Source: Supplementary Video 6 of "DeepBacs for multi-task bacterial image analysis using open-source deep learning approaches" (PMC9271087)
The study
The authors train existing open-source neural networks on microscopy images of bacteria and test them on several image analysis tasks, including segmentation, object detection, denoising, artificial labelling and super-resolution prediction.

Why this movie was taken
It tests an object-detection network (YOLOv2) on live Escherichia coli (MG1655, no drug treatment) held under agarose pads. Images are bright field, with no fluorescent marker. Three panels show separate fields, labelled Position 4, 6 and 8, each about 40 x 40 µm, the region size used to train this model. Coloured boxes are drawn by the network, not by hand: blue, rod-shaped cell without visible septation (non-dividing); green, dividing cell with visible septation; red, microcolony, defined as four or more cells in close contact. Box colour and position are therefore predictions to be checked against the cells beneath. One frame per min; the printed clock runs from 0 to 79 min. Scale bar 5 µm.

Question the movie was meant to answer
How does the network locate and classify the cells in each frame, and how do its boxes compare with what the cells are doing over time?

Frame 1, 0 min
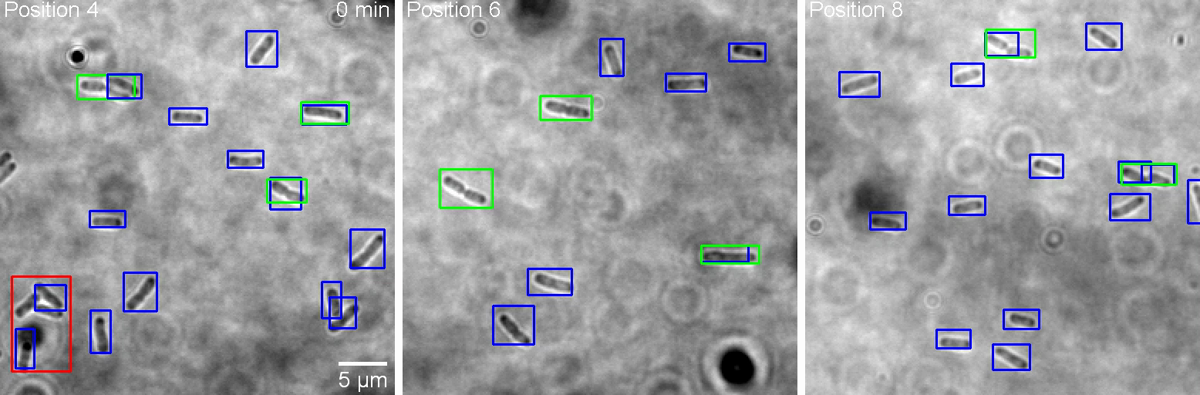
The system is a young, unsynchronised population of *E. coli* MG1655, with single rods pinned flat under agarose so that growth must play out in one plane. From other work, each rod lengthens at nearly constant width as MreB-guided enzymes insert peptidoglycan along its side wall. FtsZ then assembles at midcell and directs septal wall synthesis, and the two daughters separate. Because the pad holds daughters in place, repeated divisions should turn lone cells into microcolonies, testing whether the network can follow that change from shape alone.

At 0 min most cells are isolated rods about 2.5–4 µm long, called non-dividing. Others are late in the cycle: two longer cells in Position 6, about 5 µm long, have clear midcell constrictions and are called dividing. The close-up shows a harder case, two rods meeting end to end at a slight angle, boxed both as one dividing cell and as two separate rods. They are probably at or just past separation, where bright field cannot show whether the cytoplasm is still continuous. High in Position 4, one rod abuts two others lying flank to flank, and this trio is also called one dividing cell. The only microcolony call, in Position 4, encloses a few loosely grouped rods beside an out-of-focus dark body, so four cells in close contact is doubtful. Two parallel rods cut off by that field's edge are missed.

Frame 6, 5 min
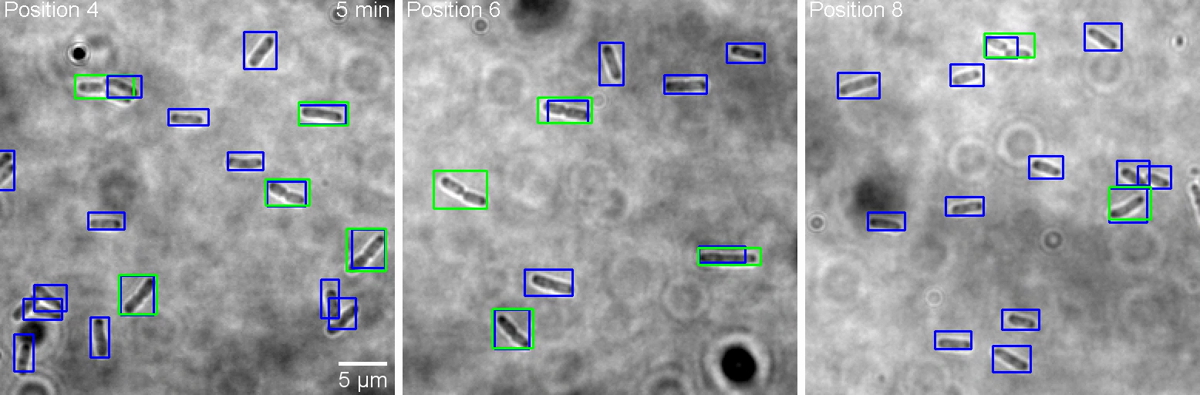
The cells are elongating too slowly to show clearly by eye: no rod plainly separates into two, and the clearest isolated rods gain only about 0.1–0.2 µm. At a typical *E. coli* rate, five minutes would add a few tenths of a micrometre at most, so this fits ordinary slow growth, although a short lag after mounting is not excluded.

The main change is in how late-cycle cells are read. Several long rods, including the diagonal one in the close-up, gain a dividing box while keeping the non-dividing one. Their waists are faint at best, so they are probably near the onset of constriction, where length may sway the network before a septum shows. The already constricted Position 6 cell is still called dividing. In Position 8, an end-to-end pair loses its dividing box from 2 min and stays as two rods, consistent with daughters already separate.

The microcolony call disappears at 3 min without the rods dispersing, supporting the earlier doubt, and a second such call flickers at 2 min over a cell-free corner of Position 6. The two edge rods in Position 4 are now detected, but boxed as one.

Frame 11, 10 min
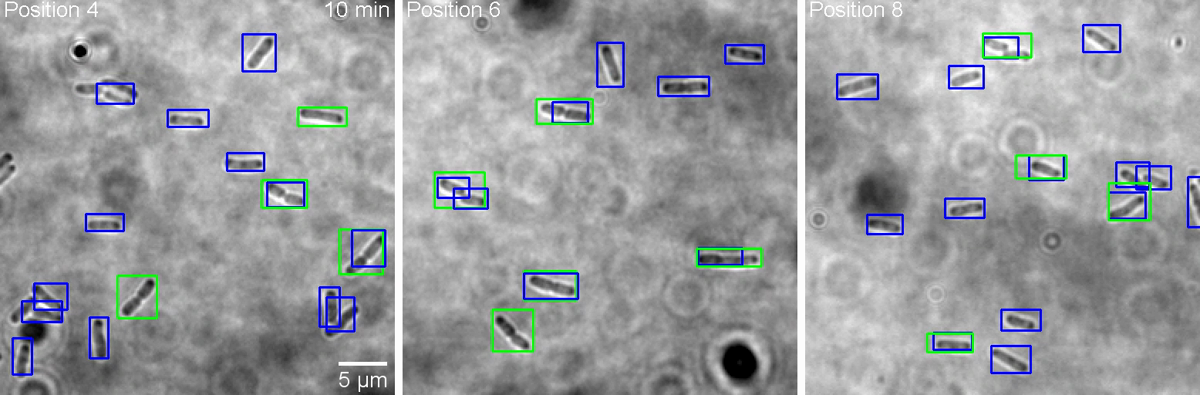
The late-cycle cells are moving through septation, and one appears to finish it. In Position 6, the cell constricted from the start holds a nearly straight, waisted outline until about 8 min. Its halves then step out of line, and by 10 min the network boxes each half as a rod while keeping the dividing box around both. Such a kink suggests that the shared septal wall has been split, probably by amidases, freeing the daughters to pivot as they elongate. The diagonal rods low in Positions 4 and 6 now show clearer midcell waists and are called only dividing, supporting the earlier reading that they were near constriction onset.

Other calls outrun the biology. High in Position 4, the three touching rods, one abutting two parallel ones, lose their dividing box at 8 min although they hardly move, and the network then boxes at most one of them. In Position 8, a short rod without a visible waist is called dividing from 7 min, in a box extending past its pole into empty pad. Growth is modest but real, the clearest isolated rods having gained very roughly a tenth of their length.

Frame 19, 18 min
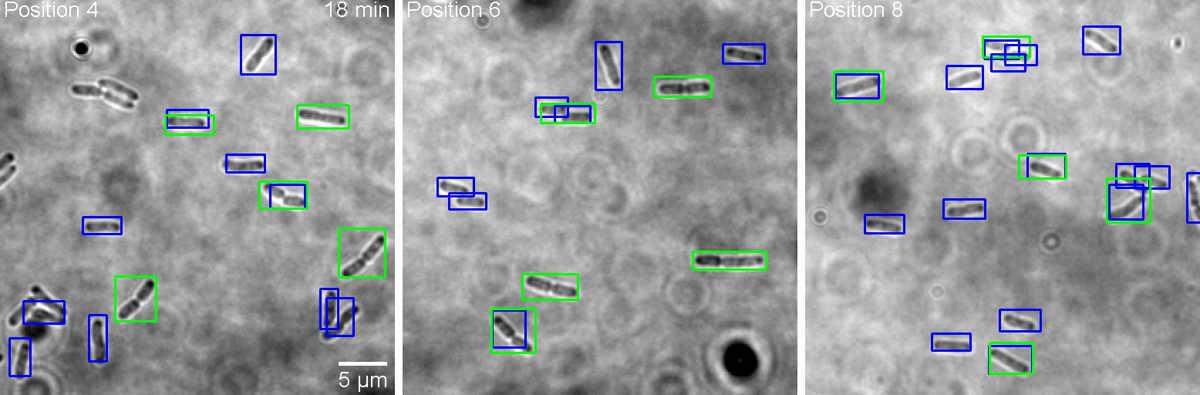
The population keeps elongating while moving further through division. In Position 6, the upper rod gains a clear midcell constriction and is called only dividing from 15 min; the long lower rod, also called only dividing from 14 min, has lengthened slightly. Side-wall growth therefore probably continues in cells that are already waisted. The offset daughters noted earlier lose their dividing box by 14 min and stay as two rods, supporting completed separation. From 15 min, the cell above them is boxed as two halves plus one dividing cell, and by 17–18 min its halves sit visibly out of line, so it has probably just separated.

In Position 4, the three-rod group keeps its arrangement, one rod end-on to two lying flank to flank, and the network often misses all three or, in single frames, calls them one dividing cell. The microcolony call in Position 8 lasts one frame, at 14 min, around a few loosely spaced rods that do not move. One short rod there loses its dividing call by 18 min without dividing; another keeps it without a clear septum.

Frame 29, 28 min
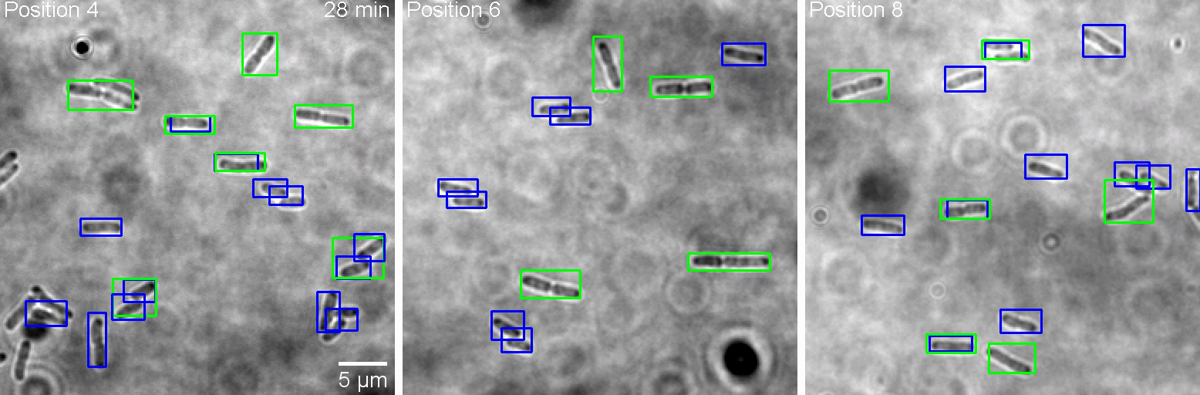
Several late-cycle cells now separate, and in some the last step is abrupt compared with the slow constriction before it. In Position 4, the right-hand diagonal rod stays nearly straight until about 21 min, bends at its waist from 23 min, then its halves step sideways between 26 and 28 min. Just below, one arm of a V-shaped pair breaks at its waist within a single minute, 27 to 28 min, its upper half swinging away. Others yield more gradually: the waisted mid-field rod in Position 4 and the low diagonal rods in Positions 4 and 6 bend and resolve into offset daughters over several minutes. Septal hydrolysis probably leaves a weakening link that bends, then gives way under the push of elongating daughters held by the pad.

The network follows with mixed lag: Position 6's daughters lose their dividing box by 24 min, and the mid-field Position 4 pair by 26 min, while two other new Position 4 pairs keep theirs. It also calls the three touching rods high in Position 4 one dividing cell from 19 min on, although they are separate cells. In Position 6, the longest rod keeps lengthening without separating.

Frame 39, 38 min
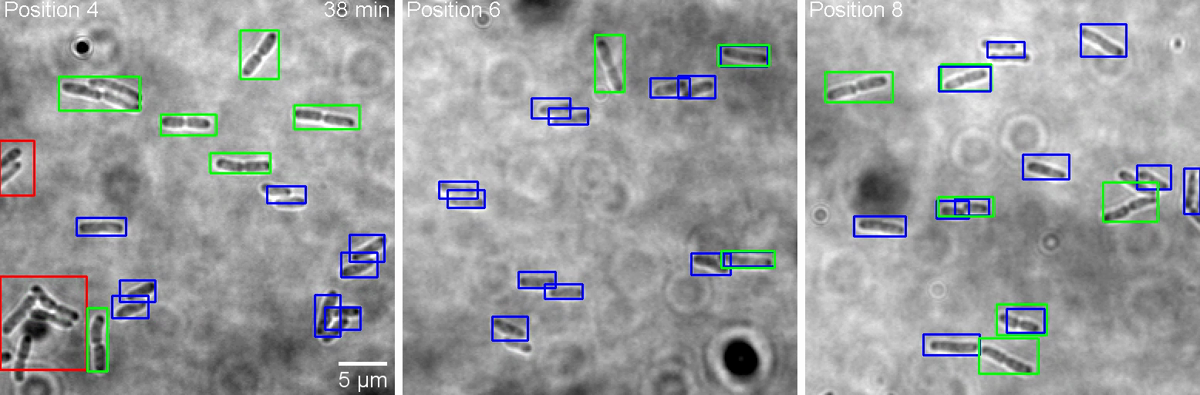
Growth now shows clearly alongside division, as expected if new cells are entering septation while older ones finish. In Position 6, three long, waisted cells separate. The longest rod kinks at midcell by 31 min, ending its delay; the low one steps into offset daughters by about 33 min, and the upper one bends at 33 min and is boxed only as two rods by 36 min. A mid-field rod in Position 8 deepens its waist, kinks from about 34 min and is boxed as two halves plus one dividing cell by 38 min. Most repeat a slow constriction followed by a bend within a few minutes, supporting a weakened septal link that gives way under growth pressure. In Position 4, two mid-field rods and the low upright rod deepen their waists and become dividing-only calls.

Rods around Position 4's dark body elongate and spread along one another. Its flickering microcolony call is now plausible, with about four touching cells. The edge call from 36 min contains only two visible rods, unless others lie outside the field. As daughters slide flank to flank, the network often boxes only one, or still calls the pair dividing.

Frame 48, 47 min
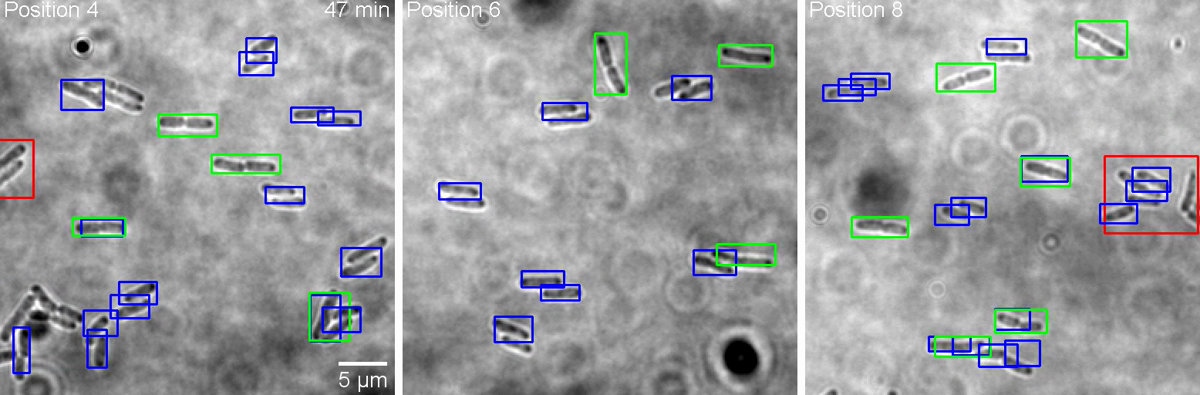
Division now dominates, with several cells completing separation while the next group approaches septation. In Position 4, the low upright rod, already bent at its waist, comes apart between 41 and 42 min, its upper half tilting away. The top diagonal rod follows by 43–44 min, and the upper-right horizontal rod's halves step apart by 47 min, as a rod under the dark body begins to kink. In Position 8, the upper-left rod parts at about 42 min and one arm of the V-shaped group snaps apart between 42 and 43 min, and a long low rod splits between 46 and 47 min. Two mid-field Position 4 rods stay straight despite deep waists, so their septal links probably still hold.

Separated daughters meanwhile creep flank to flank over many minutes. The apparent switch of one Position 6 pair at 46–47 min is in the boxes, which drop from two to one while the cells barely move. Continued elongation, perhaps with surface adhesion, probably drives the sliding. Position 8's new microcolony call, from 43 min, fits about five crowded cells. The Position 4 call around the dark body vanishes at 47 min although its rods still touch. Newly dividing calls, as on Position 4's lone horizontal rod, rest on faint waists.

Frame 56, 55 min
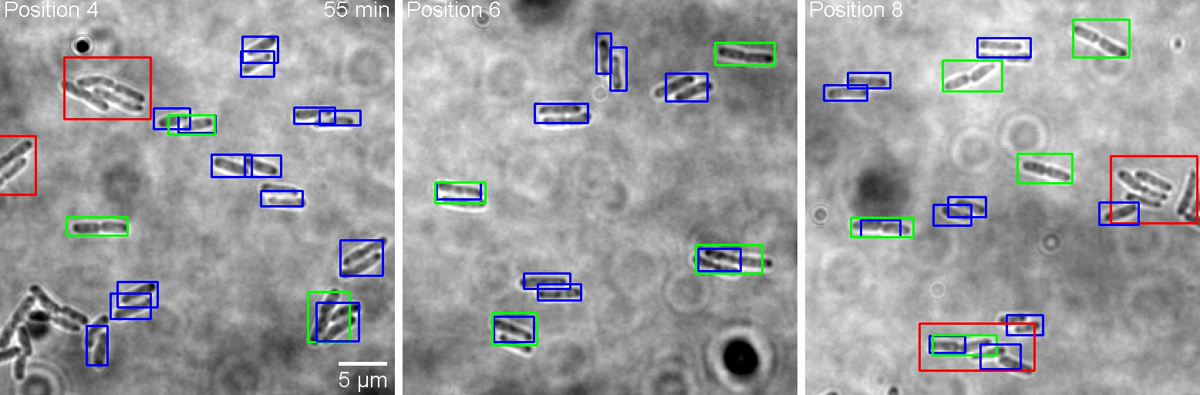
Separation followed by flank-to-flank sliding is now turning families of cells into small clusters. In Position 6, the upright rod holds together, bent at its waist, until about 52 min, then its daughters step apart within a minute and lie partly side by side by 54 min. The rod beneath Position 4's dark body comes apart by 48 min, and a short low Position 8 rod releases by 49–50 min. Position 4's two mid-field rods become slightly offset daughters, supporting the idea that their septal links were still holding; the left pair keeps a dividing call.

Daughters elongating against pad friction probably push past each other, while adhesion may keep their flanks together. In Position 4's upper-left group, the two parallel rods now show gaps at midcell and the third has slid alongside them, giving about five packed cells and a plausible microcolony call from 52 min; Position 8's low group gets one from 51 min. Yet the still-touching rods around the dark body get that call only around 51–52 min, and many are unboxed.

Position 4's lone horizontal rod lengthens and its waist sharpens, so its early dividing call anticipated real constriction.

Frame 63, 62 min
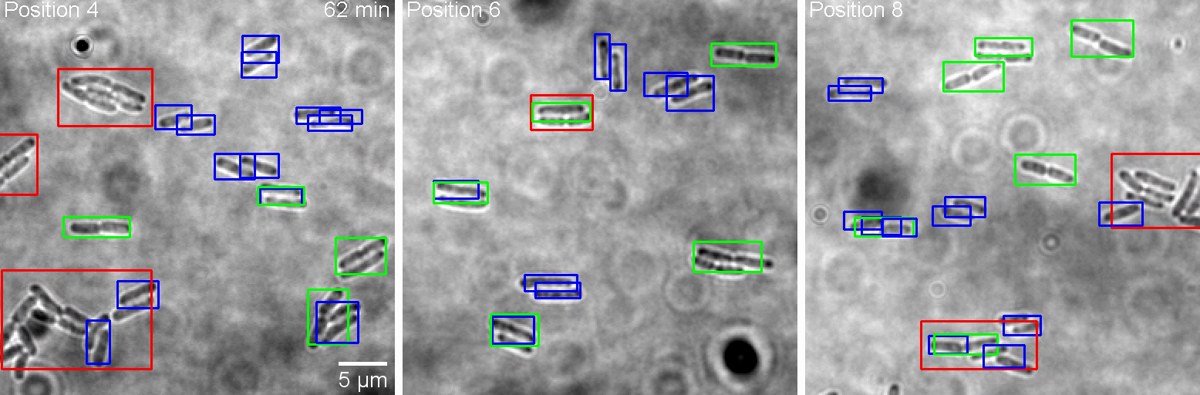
Fewer cells separate in this interval. Growth and sliding mostly pack existing daughters closer, as expected when siblings elongate between fresh rounds of septation. In Position 4 the upper-right daughters, still offset end to end at 55 min, slide until they overlap along part of their flanks. Position 8's upper-left pair does the same gradually, from about 56 min. The clearest new separation is the rod beside the dark blur at Position 8's left, whose halves gain separate boxes by 61 min and step slightly out of line while the dividing box persists. Position 4's lone horizontal rod, now about twice its starting length, deepens its waist yet stays straight, so its septal link probably still holds.

The network restores the microcolony call around the dark body from 57 min and keeps it, fitting rods that never dispersed. Side-by-side pairs remain its weakness: Position 4's right-hand pair becomes "dividing", and one Position 6 pair is called dividing, then a microcolony at 62 min, with only two rods evident. That pair's beaded outlines may mark new constrictions.

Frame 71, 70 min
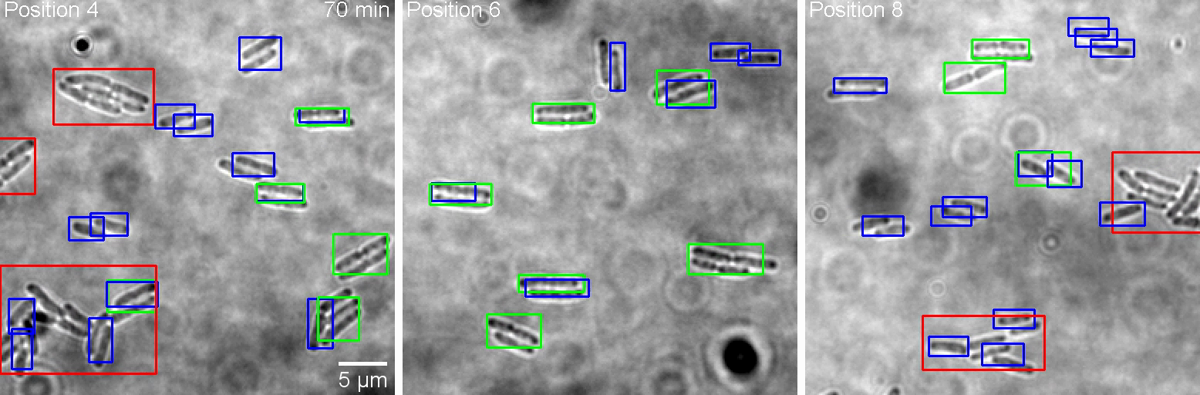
A second round of release follows the lull, and newly freed daughters begin to slide. In Position 4, the lone horizontal rod holds straight with its deep waist until about 66 min. Its halves then step out of line by 67 min and overlap end to end by 69–70 min, supporting the earlier reading that its septal link still held. Position 6's upper-right rod separates similarly by 69 min, and two Position 8 rods, at the upper right from 65 min and mid-field by 69 min, bend apart at their waists; the upper-right halves then step further apart between 66 and 67 min.

Older siblings keep packing, and they do so steadily. The right-hand of Position 4's two mid-field pairs has been creeping flank to flank since its release: it spans about 7.6 µm at 50 min but only 6.5 µm by 68 min, although its rods are not shortening. Such slow sliding suggests elongation working against continuous friction with the pad. Position 8's left pair, beside the dark blur, also overlaps further.

The network catches end-to-end separation within a few minutes but then boxes many side-by-side pairs as one rod or "dividing"; its sudden drop from two boxes to one, as at 70 min on that Position 4 pair, can make a slow slide look like a jump. Three boxes on Position 8's upper-right daughters probably count two cells. Position 6's microcolony call is gone by 63 min, confirming it was spurious.

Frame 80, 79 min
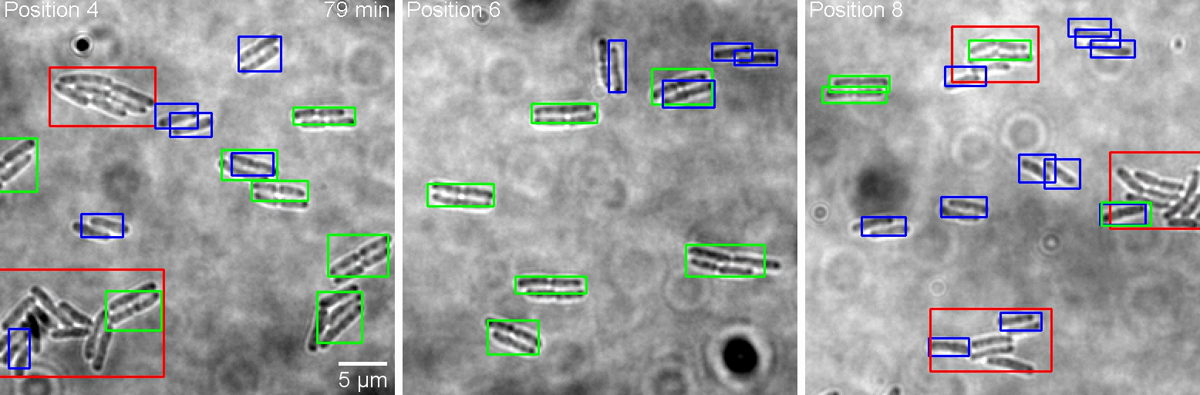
Daughters are rearranging more than separating in these last minutes, while many sibling pairs appear to approach their next septation. In Position 4, the lone horizontal rod's daughters keep creeping past each other and lie partly flank to flank by 79 min; the loss of one of their two boxes at 74 min marks no sudden movement. Position 8's mid-field pairs likewise change only slowly. This supports elongation sliding siblings past each other against steady friction. An abrupt exception is a rod beside Position 4's dark body, which swings away from its neighbour to horizontal between 74 and 76 min. That body now resolves into short, dark, elongated shapes, so it probably includes cells tilted out of the plane.

In Position 8, the upper diagonal rod's halves come apart between 72 and 73 min after many minutes with a deep waist; with the pair above, they make a plausible four-cell microcolony. The left pair gains one dividing box per sibling from 76 min, consistent with sisters constricting together. Elsewhere one dividing box often covers two touching rods, so the network still confuses neighbours with a septum. Position 4's edge call flickers between dividing and microcolony, with two rods clear and only the tips of others entering at the border.

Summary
*E. coli* rods pinned under agarose lengthen in one plane, constrict at midcell and separate into daughters that stay together, so lineages become clusters. FtsZ-guided septal synthesis and wall hydrolysis are known from other work; bright field shows only their effects on shape. The population was unsynchronised: at 0 min some cells were waisted, while Position 4's lone horizontal rod was short. Growth ran throughout, though it was hard to see at first. That lone rod lengthened from about 3.2 µm at 0 min to 3.8 µm at 20, 4.9 µm at 40 and 6.7 µm at 62 min, so it doubled in about an hour before releasing its daughters at about 67 min; a neighbour grew from about 4.1 to 6.5 µm in 40 min, a similar rate.

Separation began by 8–10 min and continued almost without pause to about 53 min, as expected of cells at mixed stages, then eased until about 60 min and resumed until 73 min. Freed daughters slid slowly flank to flank, packing into groups of four or more by 43–52 min. By 79 min many sibling pairs appeared to be constricting again.

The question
The movie answers this partly. The network redraws boxes in each frame and appears to classify by outline, length and crowding. It does best on isolated rods, deeply waisted cells (Position 6, 0 min) and daughters offset end to end (Positions 4 and 6, 38 min), usually catching separation within minutes. Some early dividing calls anticipated real constriction.

It fails mainly on contact: three touching rods are missed or called one dividing cell (Position 4, 18–20 min), and side-by-side siblings share one dividing box (62 and 79 min). Boxes can also change suddenly while cells barely move (Position 4, 70 and 74 min). Large microcolony calls fit crowded cells late on, but two-rod calls do not (Position 6, 62 min), and one marks empty pad (Position 6, 2 min). Without hand annotation or a septal marker, accuracy and true division state remain unmeasured.

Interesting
Constriction is slow, but release is often abrupt. Several cells kept deep waists for minutes, then stepped apart within one frame (Position 4, 27–28 and 41–42 min; Position 6, 52–53 min; Position 8, 72–73 min); others bent apart over several minutes. Other work describes *E. coli* separation as gradual constriction over minutes [PMC4999543], and rapid repositioning of daughters after septation by buckling, as poles that adhere push the pair together [PMC5856753]. A weakening septal link yielding to such compression would fit both. I am confident of the pattern, moderately so of the mechanism. Faster imaging of FtsZ and septal wall labels, cytoplasmic photobleaching and amidase or *envC* mutants would test it.

Daughters then slide flank to flank steadily over tens of minutes (Position 4's right-hand mid-field pair, 50–70 min). Side-by-side sliding is typical on agar and depends on the substratum and on the outer-membrane lipoprotein Lpp [PMC2818839]; polar adhesion, including antigen 43 at one pole, may contribute [PMC5856753]. The sliding is clear; its cause here is uncertain. Varying pad stiffness and deleting *lpp* or *flu*, which encodes antigen 43, would help separate these.

Sisters may constrict together, as in Position 8's left pair from 76 min, suggesting inherited size or cycle timing. Confidence is low, because the waists are faint and the movie ends. Longer lineage tracking with an FtsZ reporter, comparing sisters with unrelated neighbours, would test it.

